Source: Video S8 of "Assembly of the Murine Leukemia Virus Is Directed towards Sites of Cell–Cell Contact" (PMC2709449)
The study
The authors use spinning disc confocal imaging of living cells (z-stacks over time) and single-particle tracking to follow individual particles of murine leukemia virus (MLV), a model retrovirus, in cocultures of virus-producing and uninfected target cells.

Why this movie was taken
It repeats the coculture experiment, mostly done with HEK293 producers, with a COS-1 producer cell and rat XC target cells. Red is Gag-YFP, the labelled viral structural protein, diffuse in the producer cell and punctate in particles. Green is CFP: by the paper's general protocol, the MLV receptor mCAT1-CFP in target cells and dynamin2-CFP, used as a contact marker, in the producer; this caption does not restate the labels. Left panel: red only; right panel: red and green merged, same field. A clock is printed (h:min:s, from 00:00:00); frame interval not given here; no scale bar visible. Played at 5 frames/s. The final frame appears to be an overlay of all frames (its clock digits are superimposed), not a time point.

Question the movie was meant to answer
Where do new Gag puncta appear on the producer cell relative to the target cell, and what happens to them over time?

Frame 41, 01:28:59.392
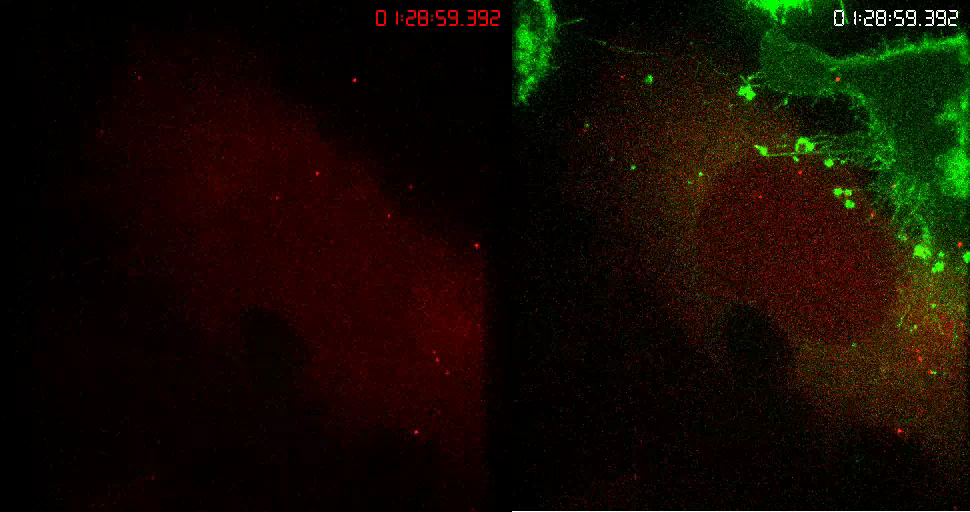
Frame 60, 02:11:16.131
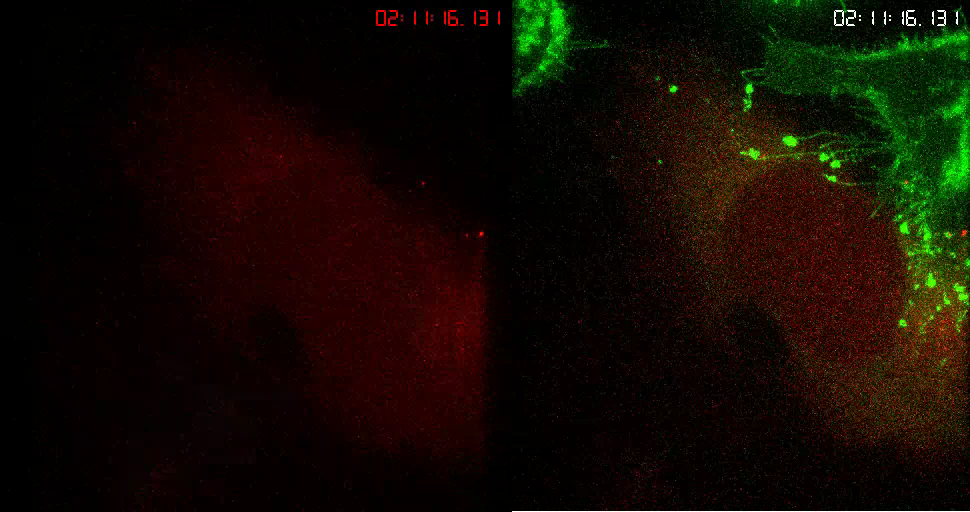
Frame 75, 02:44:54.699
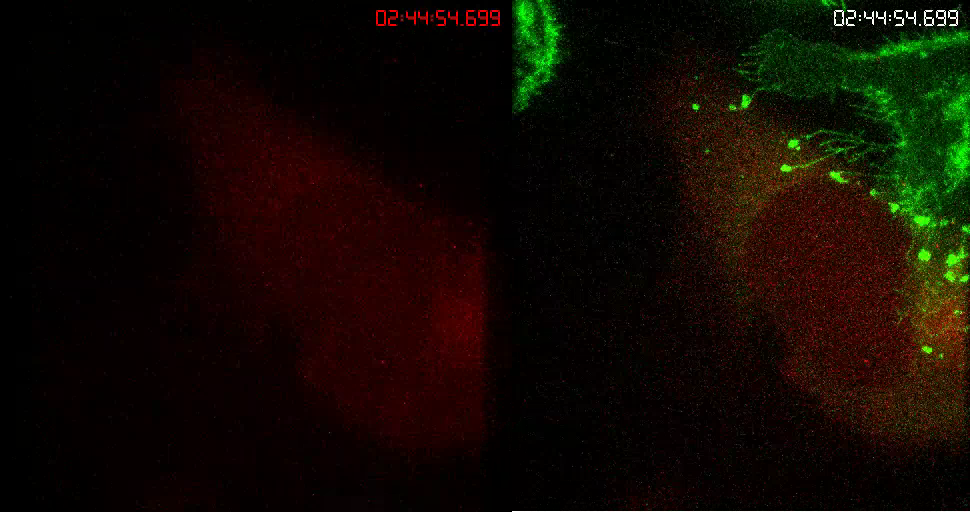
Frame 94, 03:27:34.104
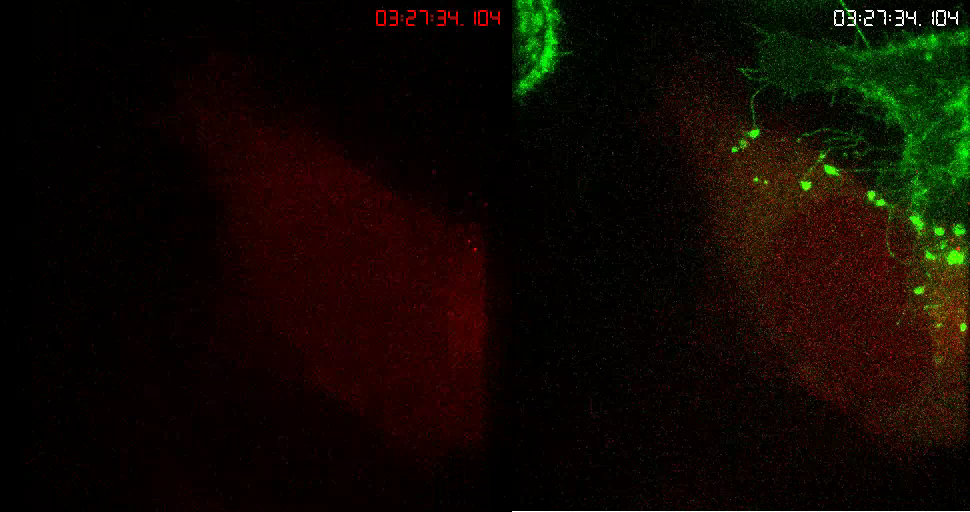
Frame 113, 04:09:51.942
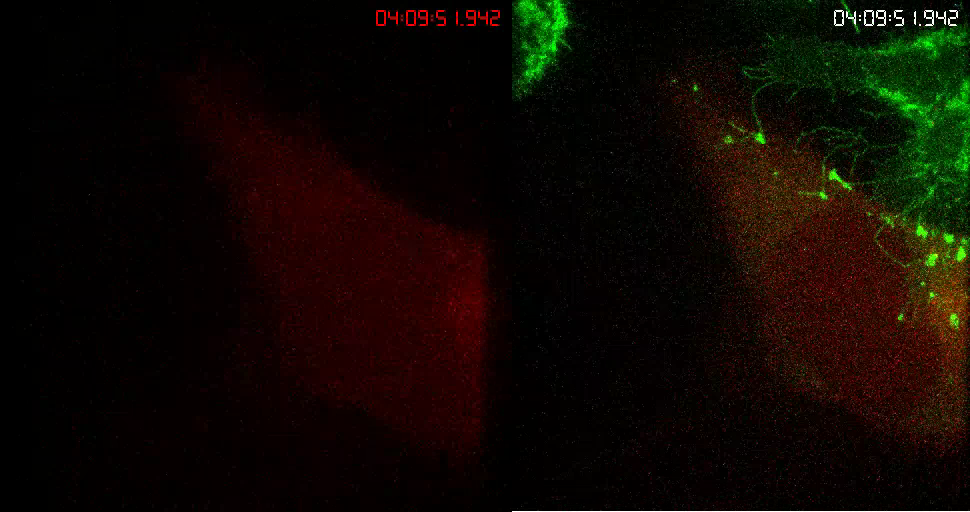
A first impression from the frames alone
Adhesions differ: old, bright anchors stop hosting lasting Gag while the dense contact near the Gag-rich patch keeps receiving it. Seen: after about 83 min, the lasting Gag puncta linked to adhesions appear at the dense contact beside the nucleus. The long protrusion's anchor survives to the end and hosts no lasting punctum after the one that grew there at 51-60 min. The bundle's knobs show only brief Gag specks. Diffuse Gag is brightest beside the dense contact. Inference: receptor-rich contact is not sufficient. An adhesion may also need nearby Gag or Env delivery, active actin, or time-limited competence. If so, polarized assembly would need contact plus a supply from the producer's interior. The event count is small, and knob number and area are greater at the dense contact.

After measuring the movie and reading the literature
Virus assembly clusters at one contact; reason unproven
In one cell, six of seven lasting virus spots that began on adhesions after about 83 minutes formed at the dense contact, but after correcting for contact area this is compatible with chance, and whether nearby viral protein supply matters was not tested.

A retrovirus-producing cell touches its target through many adhesions. The first reader noticed that, after about 83 minutes, lasting new Gag spots formed at the dense contact beside the nucleus, while older anchors stayed bright but empty, and proposed that assembly needs a nearby supply as well as contact.

What cannot be settled comes first. This is one cell, without raw stacks or Env, Golgi or microtubule labels, so the proposed cause is untested. By one fixed rule, six of seven lasting spots that began on adhesions after frame 38 lay at the dense contact; the seventh was weak, at an isolated dot far to the left. The dense zone holds 60% of knob area x time, so six of seven is compatible with chance (p~0.16). Leaving out the isolated dot's event gives p=0.047, or 0.078 if two spots on one large knob count once; the whole movie gives eight to two, p=0.087. The window was chosen after seeing the data.

The descriptive part largely holds. A punctum brightened at the upper-left knobs around frames 24-28 and slid onto the target; none that lasted followed at the long anchor. But only about 1.15 would be expected there at the dense rate, so zero says little. A 38-minute punctum appeared close to a bundle knob at frame 28, though it may lie beside it. Simulated spots of similar brightness are found equally well in both zones. On the other side, knobs with bright red signal are much rarer in the distant zone (3/733 versus 85/938 knob-frames), which leaves a real difference possible.

The Gag-rich patch does sit below the dense contact, but it is cut by the image edge and could be thickness. Fig. 10 shows perinuclear Env behind contacts in other cells. In Video S3 births are compatible with area alone and do not clearly follow diffuse Gag (low power).

Video S3 gives a lead on time: all 44 contact events fall in frames 1-76 of 157, while CFP adhesion area falls only to about half and diffuse Gag rises. Non-contact events stop too, so this looks cell-wide, or reflects light exposure or annotation.

The nearest paper is the source. It shows this movie's assembly overlay (Fig. 7N), contact down-regulation (Fig. 12), and that contact without the Env tail does not polarise assembly. Contact being insufficient is already shown; unequal competence among adhesions is not established here.

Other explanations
Needed tests that cannot be run here: raw z-stacks, several cells, Env/Golgi/microtubule labels, microtubule disruption. The rivals below share the ~40%.
1) Local Gag/Env supply (~12%). For: the Gag patch lies below the dense contact; Fig. 10 shows Env-YFP near the nucleus behind contacts in other cells. Against: the patch is cut by the image edge and may be thickness; in Video S3 birth rate did not clearly track diffuse Gag (4.75 at Gag 18.9; 1.77 at 33.2; 4.02 at 1.3 on 3 events; but lowest, 0.43, at 9.4).
2) Time-limited competence (~18%). For: the anchor hosts one event then none; in Video S3 all 44 contact events fall in frames 1-76 of 157, while knob area was 1,069 px/frame in frames 81-100 and 837 at the end against 1,639 at the start, and diffuse Gag rose overall. Against: S3 non-contact events (8) also all fall by frame 61, so the stop is cell-wide, or due to light exposure or where annotation ended; by the paper's own contact outline, contact area fell from 112.6 to 50.5 um2 by frame 76, so the contact was shrinking; in Video S8 the dense contact is also old and keeps hosting.
3) Contact geometry or remodelling (~10%): distant knobs hang on thin filopodia over a retracting part of the producer. Not separable from 1.
4) Missed events (<5%): injected puncta of peak 25+ recovered equally; planes outside the displayed image cannot be checked.

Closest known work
PMC2709449 (opened; source, nearest): same movie, contact-enriched assembly, contact cycle, Env tail needed; differs in pooling contacts. Left as new would be only unequal competence among adhesions of one producer, which is not established here. PMC6334456 (opened, passages): HIV-1 T cells, Env-dependent adhesion precedes Gag redistribution, so contact and Gag recruitment are separable; differs in virus and cell, no comparison of several contacts on one cell. PMC5068534 and PMC3164651 (abstracts only): contact polarises organelles and viral proteins at HIV-1 synapses, the general form of the supply idea. PMC1592117 (abstract only): Env tail motifs control intracellular trafficking. Four searches found no per-area comparison of separate contacts on one producer.

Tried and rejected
Detection failure at distant knobs: rejected by injected puncta. Duplicate frames: none. Static tracks with peak below ~15, mostly outside the contact: treated as noise or compression blocks. Tracks starting at the right edge (f52, f68, f141) not counted as births; tracks more than 4 px from a knob (f15, f48, f79 twice, f106) excluded, f28 (4.1 px) shown separately. The f39 distant track, omitted in the first version, is now counted. Knob-frame proportions not used as a test (autocorrelation). First area script failed on syntax. Video S3 position test found no departure from area (p=0.16; only 21 automatically read crosses of the paper's 44).

